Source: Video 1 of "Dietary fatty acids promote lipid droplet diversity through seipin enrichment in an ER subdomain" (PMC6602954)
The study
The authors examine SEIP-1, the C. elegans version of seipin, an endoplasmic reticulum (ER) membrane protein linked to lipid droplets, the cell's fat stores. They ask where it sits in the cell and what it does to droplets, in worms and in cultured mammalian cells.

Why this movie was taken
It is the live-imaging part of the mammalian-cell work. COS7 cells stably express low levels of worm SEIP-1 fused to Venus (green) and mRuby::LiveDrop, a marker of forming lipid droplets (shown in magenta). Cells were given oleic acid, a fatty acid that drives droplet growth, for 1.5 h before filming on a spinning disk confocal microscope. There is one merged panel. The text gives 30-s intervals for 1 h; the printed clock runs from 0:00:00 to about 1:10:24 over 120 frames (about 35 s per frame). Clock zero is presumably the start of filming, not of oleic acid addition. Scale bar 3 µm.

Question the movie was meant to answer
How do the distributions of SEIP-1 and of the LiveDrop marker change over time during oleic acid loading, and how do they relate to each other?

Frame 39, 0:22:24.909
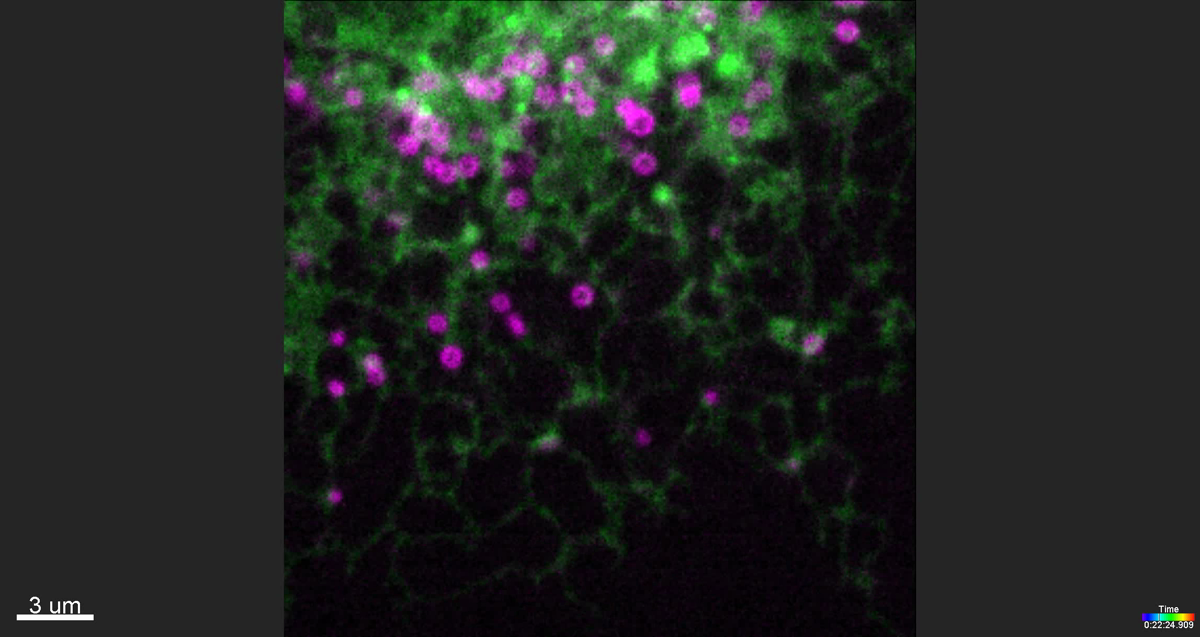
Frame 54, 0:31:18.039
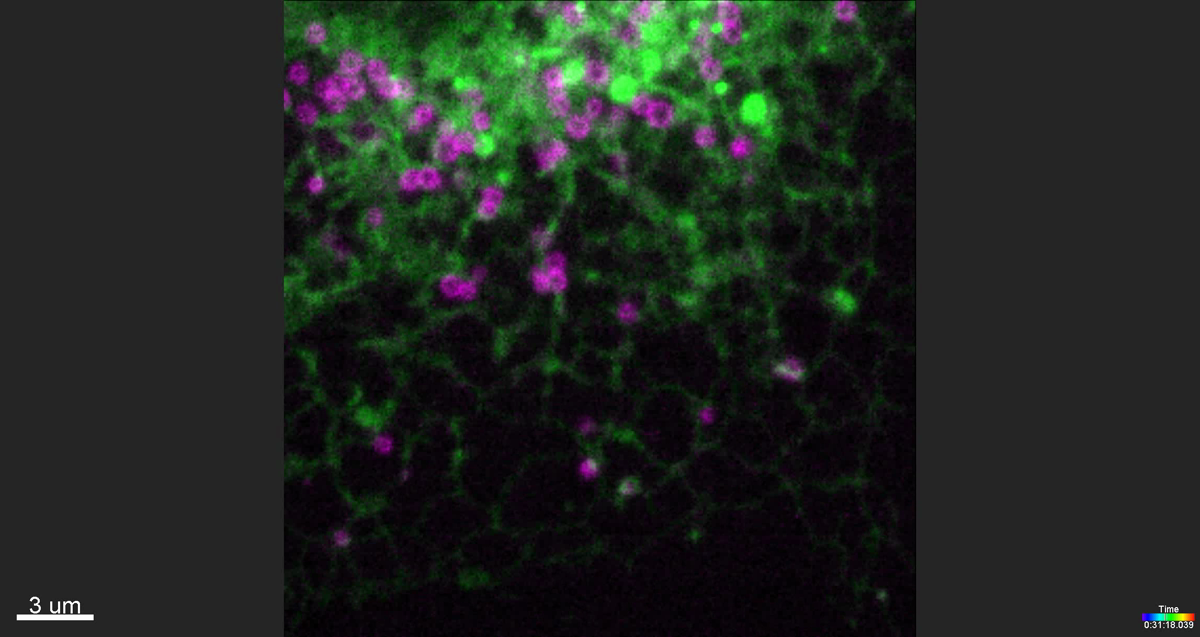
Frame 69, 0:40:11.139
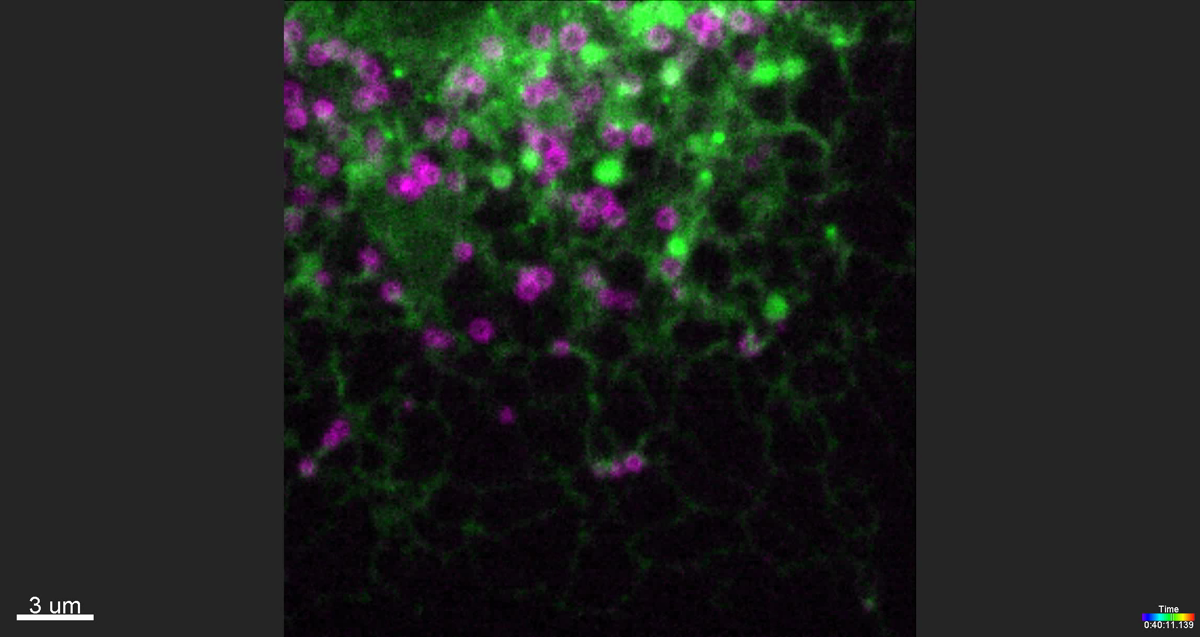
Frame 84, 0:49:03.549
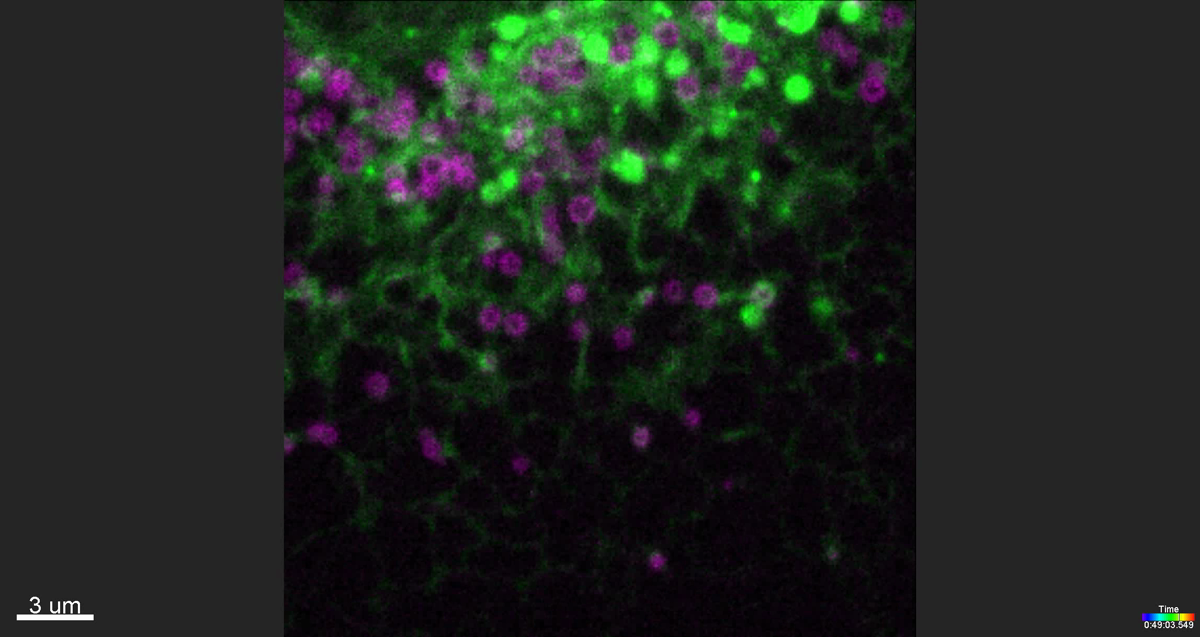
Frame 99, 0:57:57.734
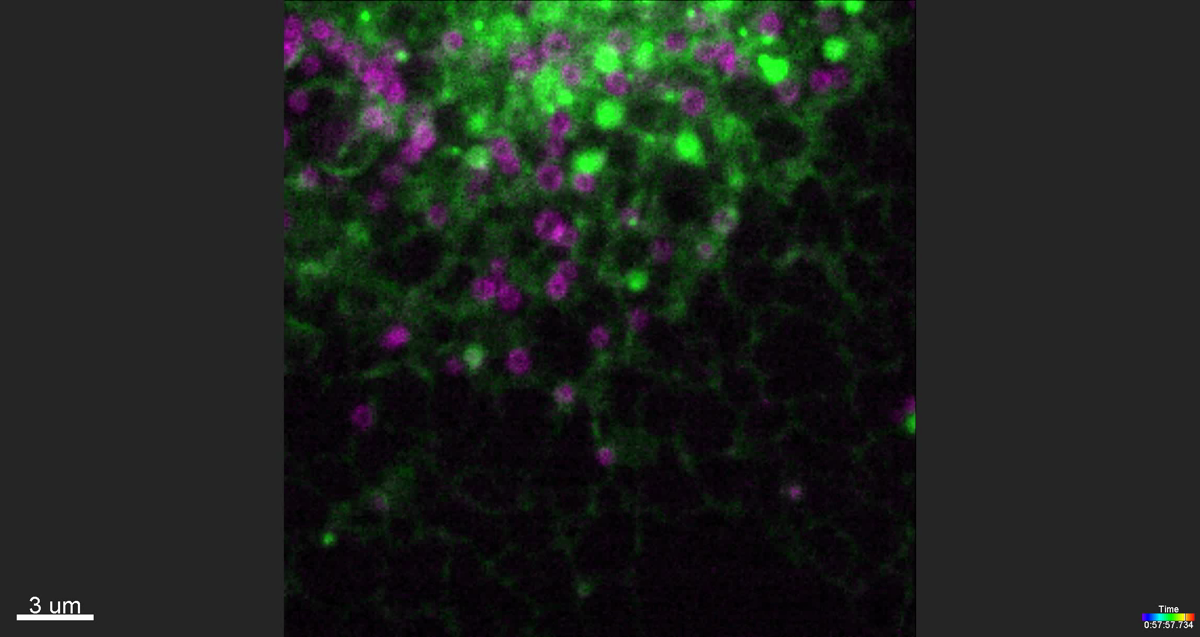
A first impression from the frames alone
A tiny SEIP-1/LiveDrop focus becomes a larger droplet with a bright SEIP-1 shell. Seen: a small pale focus carrying both markers persists for tens of minutes. By frames 96-120 it is a bright SEIP-1 ring around a LiveDrop-containing centre, while surrounding ER fades and typical droplets keep their width. The notes put its LiveDrop profile at about 0.5 to 0.75 µm. Known: seipin acts at ER-droplet contacts and helps droplets grow. Inference: SEIP-1 is recruited to, or retained on, a selected growing droplet late in loading. Gain against a fading background argues against simple brightness drift. It is one droplet, and links across sampled frames are not certain.

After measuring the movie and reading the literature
Seipin builds a ring around one growing droplet
One small spot carrying seipin and a fat-droplet marker slowly becomes a larger droplet with a bright seipin ring, and this is the very droplet the authors mark with a red arrow in their own figure.

The limits come first. One droplet was followed closely, in one focal plane of one cell, and cause was not tested. During oleic acid loading, a small spot in the outer ER carries both SEIP-1 and the LiveDrop droplet marker. It moves inward and becomes a larger droplet with a bright SEIP-1 ring. I followed it over frames 41-120. The link is secure after about frame 70; before that it twice touches LiveDrop-rich droplets, so identity there is likely rather than certain.

In this droplet the change is real. SEIP-1 rises from 18.8 to 52.1 units between frames 58-79 and 109-120 (2.2-fold from the very first window), while the ER signal falls. The LiveDrop profile widens from 0.58 to 0.77 µm, though total LiveDrop ends below its start. The rise holds with three measuring sizes. Other LiveDrop objects lose green, so display drift or bleaching does not explain it. The early spot is near the optical limit, so the ring shape partly reflects the droplet becoming large enough to resolve. LiveDrop, too, ends as a rim.

It is not a rule for every droplet. The paper's second arrowed droplet gains SEIP-1 (17.7 to 30.8) without significant widening. Thus 2 of 2 arrowed droplets gain SEIP-1, but only 1 of 2 also clearly widens. A third double-labelled droplet shows no strong rim by eye. In Video 3 one focus gains SEIP-1 and widens. In Video 2 one droplet gains SEIP-1 and then loses some of it, and another grows with little SEIP-1. Automatic measurement did not find SEIP-1-rich isolated objects wider than the others, but that test is crude.

This is the authors' own example. Fig. 3b comes from this movie, and its red arrow marks this droplet at four times; three positions I converted match my track within about 10 pixels. The caption calls it maturation of peri-droplet cages, and the text says such puncta develop into droplets. Supplementary Figures 3, 7d and 8c fit. Fly-cell work had reported LiveDrop puncta being stabilised and growing after meeting seipin.

My explanation is cage maturation on this growing droplet, about 90%. Accumulation with enlargement is seen; causation, selection and recruitment versus retention are untested. What I did not find in print is only the time course on one droplet. Interest is low because the finding is already displayed and described.

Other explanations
Focus or display drift (about 5%): for it, single plane and field jitter; against it, gain over about 40 min at three disc sizes while ER and other LiveDrop objects lose green. Identity swap (about 10% for frames 39-69, under 5% after 70): for it, the contacts and the 77-78 jump; against it, no competing double-labelled object at the key links. The authors' arrows give the same positions, but that is their judgement, not independent proof. Fusion with a neighbour (about 5%): LiveDrop total rises during contacts but returns to 10-16 units afterwards. Resolution limit: probably explains part of the spot-to-ring change, not the rise in integrated SEIP-1. Recruitment versus retention: cannot be separated here.

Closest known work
PMC6602954 (opened, source): same droplet and same claim; lacks only a per-droplet time plot. PMC5035145 (opened in passages): in fly S2 cells LiveDrop puncta that meet GFP-seipin foci are stabilised and grow; same order of events, but discrete foci within minutes, not a full ring late in loading. PMC6063905 (abstract only): yeast seipin and Pex30 cooperate in budding; bears on Video 3. PMC8930772 (abstract only): 'cage' there is a molecular structure, not ER around a droplet. Left as new: only the measured time course of one droplet.

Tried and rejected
Against my reading: SEIP-1 first falls (24.1 to 18.8) and LiveDrop total ends below its start. Blue-arrow droplet: widening not significant, LiveDrop falls 36.3 to 20.3 (rho -0.88), SEIP-1 is noisy and some samples lie in dense ER or are mis-centred, such as frame 96. Double-labelled objects become rarer: isolated objects with green above 15 fall from 202 of 578 detections (frames 1-20) to 24 of 224 (109-120), and they are not wider than low-green ones in any window (0.63 against 0.74 µm late), so Fig. 3c's size difference is not reproduced by this crude, neighbour-excluding test (detections, not independent droplets). Field registration explains only part of the jumps. Local background rises at 97-110, but SEIP-1 stays high when it falls to 10-15 at 113-118. Video 3 tracking fails before frame 18.

